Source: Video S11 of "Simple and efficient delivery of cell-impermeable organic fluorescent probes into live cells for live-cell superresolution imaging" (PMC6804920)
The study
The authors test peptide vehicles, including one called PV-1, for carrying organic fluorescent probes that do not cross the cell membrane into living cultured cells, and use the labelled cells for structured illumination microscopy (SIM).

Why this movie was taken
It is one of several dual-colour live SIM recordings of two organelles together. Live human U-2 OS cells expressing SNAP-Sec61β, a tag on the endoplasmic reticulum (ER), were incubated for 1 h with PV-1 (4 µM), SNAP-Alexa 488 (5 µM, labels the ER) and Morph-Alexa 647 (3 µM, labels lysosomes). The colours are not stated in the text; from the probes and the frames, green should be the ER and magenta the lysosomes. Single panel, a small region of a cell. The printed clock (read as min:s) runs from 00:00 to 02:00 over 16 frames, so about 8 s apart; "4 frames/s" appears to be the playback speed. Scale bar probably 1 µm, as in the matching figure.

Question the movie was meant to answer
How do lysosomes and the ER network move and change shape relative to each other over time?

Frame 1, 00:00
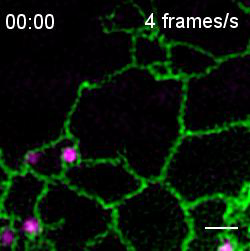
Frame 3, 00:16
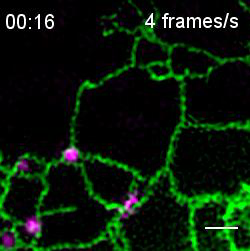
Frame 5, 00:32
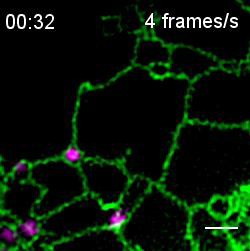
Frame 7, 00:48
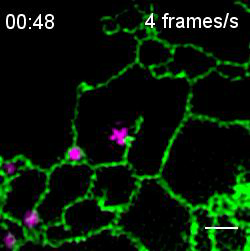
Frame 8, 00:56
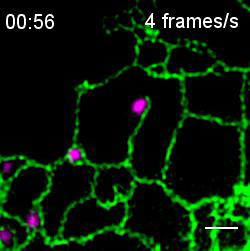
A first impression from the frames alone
An ER sprout seems to mark the tubule's start site before the lysosome arrives. At 00:24 the strand has a faint protrusion, and at 00:32 a small ER spot stands just above it, nearly detached in the image. The mobile lysosome is then about 2 µm away (if the bar is 1 µm). At 00:48 the new tubule leaves the strand within roughly 0.2 µm of that spot, pointing the same way, after the lysosome has crossed there. A frayed tip at about the same place at 00:00 may be an earlier attempt. If real, the lysosome did not choose the site. An existing track, probably a microtubule crossing the strand, may have launched ER sprouts first and carried the lysosome later. The notes treat the tubule as starting with the lysosome. The nub is not clear at 00:40, and one spot could be reconstruction noise or a moving strand.

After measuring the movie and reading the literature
ER sprout seen before a lysosome-linked tubule
In one event in one cell, a small sprout of the endoplasmic reticulum appeared about 16 seconds before a tubule with a lysosome beside it was seen along the same line, but similar sprouting happens where no lysosome is involved, so whether the site was chosen in advance is untested.

The tests that would decide this could not be run: raw frames, a microtubule channel, faster imaging and many start sites. What follows rests on 1 of 1 event in one movie; no comparable event was identified in the four others opened.

The endoplasmic reticulum (ER) is a web of tubules that constantly sprouts and retracts. Here a lysosome crosses an ER strand between 00:40 and 00:48 and is then seen beside a new tubule. The first reader proposed that an ER sprout had marked the start site beforehand.

One part holds. At 00:32 a compact green spot lies 0.2 µm above a corner of the strand, peak 117 against a background of 0-10, the only off-strand ER maximum above 60 in that frame. The lysosome is then about 2.1 µm away. The spot lies within 0.08 µm of the line the tubule follows at 00:48; 0.9% of comparable positions lie within 0.2 µm of that line, a post hoc figure. The other sightings are weak. The 00:24 nub peaks at 61 and resembles other faint dots; the 00:00 'frayed tip' looks like SIM fringing; 00:08, 00:16 and 00:40 show no spot.

What it means is untested. In S9, one strand corner near a trapped lysosome, but not touching it, forks and buds on and off for about two minutes before ER reaches outward. In S8, emptied spot sites regained ER in 12/46 cases vs 8/66 mirrored controls at the strictest threshold, but 64/306 vs 63/392 and 146/719 vs 140/862 at looser ones, a small excess without a significance test. S10 gave 0 of 2 and S9 no excess at t+2. The main movie's own counts favour return (5/11 vs 0/18) but are few and may include this event.

A tracking study reports that new ER tubules often retract, at 0.25 per second (PMC11494354). At 8 s sampling, the sprout and the later tubule are therefore probably separate growth events, consistent with the empty frame between them.

The best reading is an ordinary sprout followed by a tubule at nearly the same place, with the lysosome alongside. A lysosome-pulled tubule plus coincidence is the main rival. At 00:48 the ER tip lies about 0.9 µm beyond the lysosome, but exposure order is unknown.

The paper reports only that the lysosome was bound to the tubule end and moved with it; Fig. 4k omits 24 and 32 s. ER hitchhiking on lysosomes is known. What is left as new is this single precursor; three likely papers could not be opened.

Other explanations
1. The lysosome, or its motors, pulled the tubule out, and the earlier sprout is coincidence: about 25%. For: the lysosome is at the tubule in frame 7, ER hitchhiking on lysosomes is reported, no spot remains in frame 6, and sprouting occurs elsewhere. Against: close alignment (0.9% within 0.2 µm, post hoc) and the ER tip beyond the lysosome in frame 7, though exposure order is unknown.

2. SIM reconstruction artefact or a strand moving during exposure: about 10% for the frame-5 spot, much higher for frames 1 and 4. For: comb and star patterns occur on moving structures in this movie and in S8-S10; raw frames are unavailable. Against: the frame-5 spot is compact, has no fringes and is the only bright one in its frame.

3. A separate small vesicle with trapped green dye: about 5%. The paper reports off-target probe puncta in lysosomes, shown with tubulin probes. Against: no magenta there, and the spot sits above an ER corner.

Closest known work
Nearest opened: PMC11494354 (passages). Same: ER tubules spawn from existing strands, often stop and retract ('catastrophe', 0.25 per s), grow at about 1 µm/s, and can be driven by microtubule motors, plus-ends, endosomes or lysosomes; spawning rate may be heterogeneous because of microtubules. What is left as new: one event in which a sprout precedes, at nearly the same place, a tubule with a lysosome beside it. The passages read do not test whether a retracted sprout's site is used again.

PMC8302662 (opened; passages): ER tubules hitchhike on moving lysosomes in neurons, with Arl8b and SKIP cited as required. Differs: no earlier sprout mentioned.

PMC8355327 (opened; passages): activity in established tubules, with signs of contact with microtubules or organelles; not new tubules.

PMC8732269 (opened; passages): ER proteins read microtubule modifications and shape organelle distribution; no sprout sites.

PMC7090928 (not opened; abstract only): ER extension by motors and microtubule tips.

Leads that could not be opened: PMC7744115, PMC2922647 and PMC6392041, tried from memory as the lysosome-ER network, ER sliding and GI-SIM papers. Not used as evidence; they may already cover this.

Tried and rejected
Drift as the cause: successive shifts at most 0.5 px. Bleed-through from the lysosome: it is about 2.1 µm away and red is near zero at the spot. Counting frames 1 and 4 as independent precursors: rejected, as they are close to other off-strand maxima and frame 1 looks like fringing.

Recurrence, first version: ER at the spot's site at t+2 in S8 33% of 1225 vs 19% base, main movie 56% of 34 vs 19%, S9 25% of 12 vs 23%, S10 0 of 2 vs 19%. This mixes persistence with return. At t+1, S9 was 67% vs 17% and S10 0 of 2 vs 20%. Gap-conditioned with mirrored controls: S8 as given above, a small excess. Main movie 5/11, 3/6 and 2/2 vs 0/18, 0/14 and 0/6: this favours return, but thresholds are nested, events are few, and the event under study is not shown to be excluded, so it is not used as independent support. Both tests also pick up moving strands and fringes. S4, ER only, was viewed but not scored.

